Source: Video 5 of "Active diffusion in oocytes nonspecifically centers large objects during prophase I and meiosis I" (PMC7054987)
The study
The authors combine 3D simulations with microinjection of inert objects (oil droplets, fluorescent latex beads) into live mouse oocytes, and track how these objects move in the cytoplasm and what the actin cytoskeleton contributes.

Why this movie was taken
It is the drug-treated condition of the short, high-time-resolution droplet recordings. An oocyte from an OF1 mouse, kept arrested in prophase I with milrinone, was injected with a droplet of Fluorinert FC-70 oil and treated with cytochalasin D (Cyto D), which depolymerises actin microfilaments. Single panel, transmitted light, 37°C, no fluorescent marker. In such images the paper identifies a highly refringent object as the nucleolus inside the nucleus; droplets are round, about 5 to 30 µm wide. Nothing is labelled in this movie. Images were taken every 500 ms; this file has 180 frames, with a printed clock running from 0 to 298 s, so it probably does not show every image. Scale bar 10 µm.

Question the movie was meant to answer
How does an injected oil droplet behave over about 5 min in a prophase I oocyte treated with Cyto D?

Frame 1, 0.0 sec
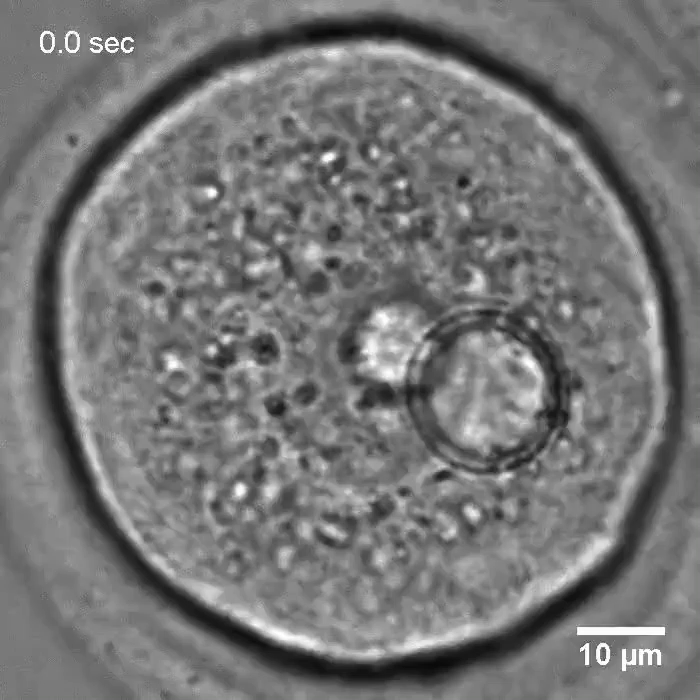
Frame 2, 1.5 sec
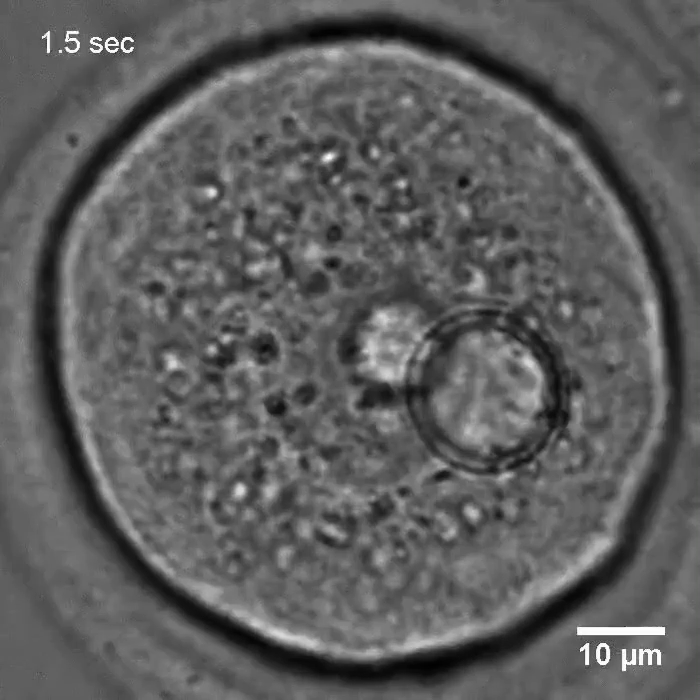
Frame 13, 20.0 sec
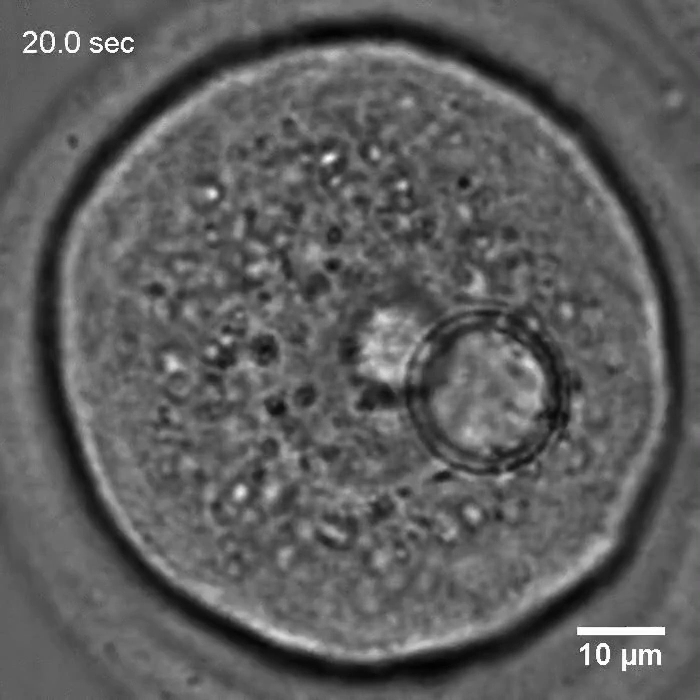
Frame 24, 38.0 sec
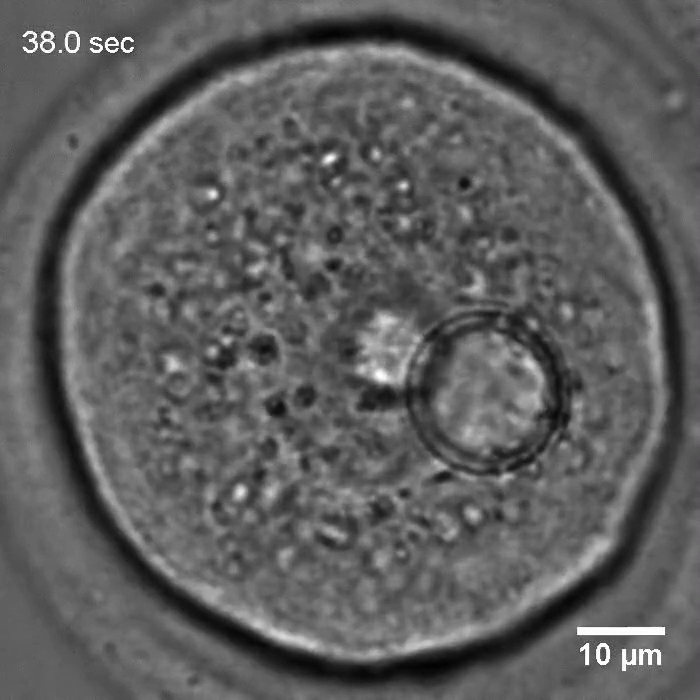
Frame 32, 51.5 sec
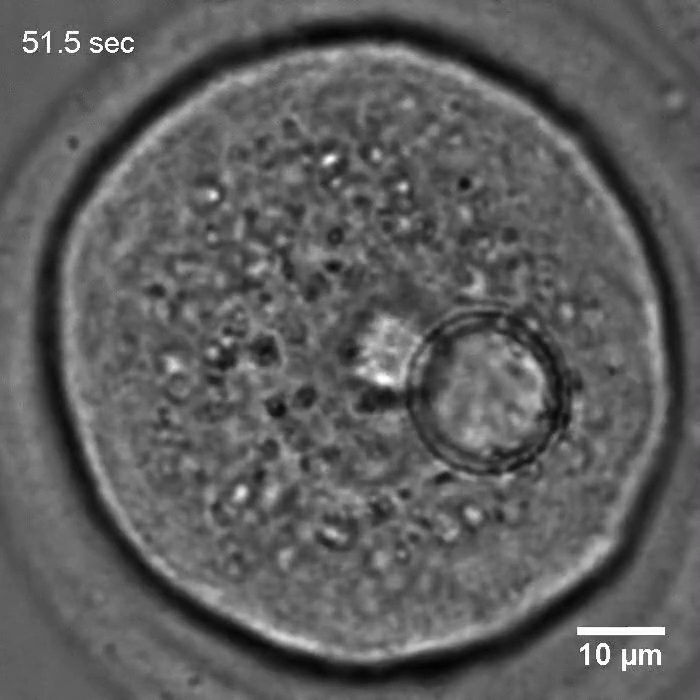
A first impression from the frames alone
A dense oil droplet does not visibly sink, so the actin-depleted cytoplasm may bear load and not simply be viscous. Frames: the droplet's outline, double rim and apparent size stay essentially constant for 298 s, next to granules that also stay sharp. Established: FC-70 is a heavy fluorocarbon, about 1.9 times as dense as water. Inference: for a droplet about 18 µm wide, in a fluid about a thousand times as viscous as water (the value assumed in the notes), Stokes sinking would be roughly 0.2 µm/s, or tens of micrometres over the movie. That should carry it out of focus. The droplet must already be supported (by nucleus, lower cortex or another structure), or the effective viscosity must be far higher than assumed, or the cytoplasm must be a weak solid. The buoyant stress is only around 0.1 Pa, so a very soft network of ER, lattices or intermediate filaments would be enough. The notes' statement that stillness needs no confinement considered thermal motion but left out gravity. Loss of active stirring and mechanical support by a non-actin matrix may therefore both contribute.

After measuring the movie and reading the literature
Heavy oil droplet stays put; cause untested
In one drug-treated mouse egg cell without actin filaments, an oil droplet nearly twice as dense as water does not sink measurably over five minutes, but one untreated egg cell does the same and optical clues suggest the droplet already lay low, so the movie does not show what carries its weight.

What carries the droplet cannot be tested with this material: no z-stack, tilt, density-matched droplet or rheology in Cyto D is available. What can be seen is that a droplet of oil nearly twice as dense as water does not sink, in 1 of 1 prophase I Cyto D oocyte shown.

Over 298 s the rim of the 18.4 µm droplet shifts by under 0.2 µm, its bright-interior edge by 0.03 µm, and granules stay sharp. The double rim is not quite constant: its outer line fades. A ray model with assumed indices bounds vertical motion relative to focus at about 0.5 µm. The measure can see depth change: in Video 3, with actin, interior brightness climbs from 1.02 to 1.74 in four frames, with the cell edge unchanged between frames 1 and 3. A purely viscous 1 Pa.s cytoplasm would allow tens of micrometres of fall (hand calculation), so something holds the droplet.

That the actin-depleted cytoplasm bears the load is not shown. Stillness is not peculiar to Cyto D: the droplet in Video 4, actin intact, also keeps its rim for 248 s. And the optics suggest this droplet was already low. Bright interior inside a dark ring puts focus above its centre; the bright inner fringe of the cell edge puts focus below the equator. Together they place it 22-25 µm from the cell centre, near the 27 µm of cortex contact.

Several measurements cut against that reading. The model fits imperfectly and contact is not seen. The Video 4 droplet seems about 10 µm short of contact yet does not sink (inference). Video 3 brightness returns to 1.08 at frame 5, so refocusing or active motion is mixed in. And a droplet 15 µm off-axis on a bowl should slide inward; here it moves 0.28 µm outward. In meiosis I with Cyto D the Video 8 droplet shifts about 1.7 µm in 17.7 h, and Fig. 5F shows others staying off-centre for 650 min. Viscoelastic cytoplasm, cortical adhesion or a flattened floor remain possible.

The source paper already reports near-immobility, an exponent of 0.57 in Cyto D and an elastic modulus near 13 Pa with actin. At that stiffness sag would be about 13 nm, so the Stokes baseline was ill-chosen. I found no discussion of droplet settling in the passages read. The nearest paper opened is on gravity against nuclear actin in frog oocytes, where actin loss does cause sedimentation.

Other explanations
A. Viscoelastic or very viscous non-actin cytoplasm holds it, about 35%. FOR: off-centre droplets stay for 650 min in Cyto D in meiosis I (Fig. 5F, dataset n = 13); MSD exponent 0.57 in prophase I Cyto D (Fig. S2E); the Video 8 droplet shifts only about 1.7 µm in 17.7 h; moduli of about 13 Pa (elastic) and 11 Pa (viscous) at 10 Hz in prophase I (Fig. S5) make a purely viscous 1 Pa.s fluid the wrong baseline. By hand: weight about 29 pN; Stokes speed 0.17 µm/s at 1 Pa.s, about 50 µm in 298 s, roughly half in a closed cell; elastic sag about 13 nm at 13 Pa. AGAINST: the moduli are with actin, at 10 Hz, on 1 µm vesicles; the tracks are X,Y only; a low exponent can also come from tracking noise or cortex contact; stillness occurs with actin too (Video 4).
B. Nucleus supports it, under 10%. FOR: nucleolus and droplet overlap in projection. AGAINST: the droplet rim overlies the nucleolus and seems lower (inference); the Video 8 droplet stays after its nucleoli disappear.
C. Focus follows the droplet and hides sinking, under 3%: granules and cell edge keep their focus.
D. Depth change not detectable: opposed by Video 3.

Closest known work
PMC7054987 (source, opened): same droplets, near-immobility in Cyto D, subdiffusion, elastic modulus; no weight-support argument in the passages read. Nearest other paper opened: PMC4649616 (Feric et al. 2015, passages): gravity against a soft network of about 0.1 Pa with creep in the Xenopus oocyte nucleus, where actin disruption lets bodies sediment. Same force-balance logic; differs in compartment, species and outcome after actin loss. What is left as new: only the untested question of whether a non-actin cytoplasmic matrix holds a heavy droplet in the mouse oocyte. Not opened: Feric and Brangwynne 2013 and Hosu et al. 2008 (both cited by the source); PMC4728338 (cell viscosity); cytoplasmic lattice papers PMC2935378, PMC10209520, PMC13728194.

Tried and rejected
Absolute depth calibration: impossible without a z-stack; only a ray model with assumed indices, imperfect fit. First Video 8 tracking locked on the wrong place for about the first 19 frames, redone. In Video 8 the rim contrast grows (minimum 0.63 to 0.48, maximum 1.42 to 1.73) and the rim radius rises 7.00 to 7.15 µm: not strictly constant in depth. Video 3 not used to test sliding because active centring confounds it. Searches for magnetic or large-droplet rheology in eggs found nothing relevant, so the literature check is incomplete.

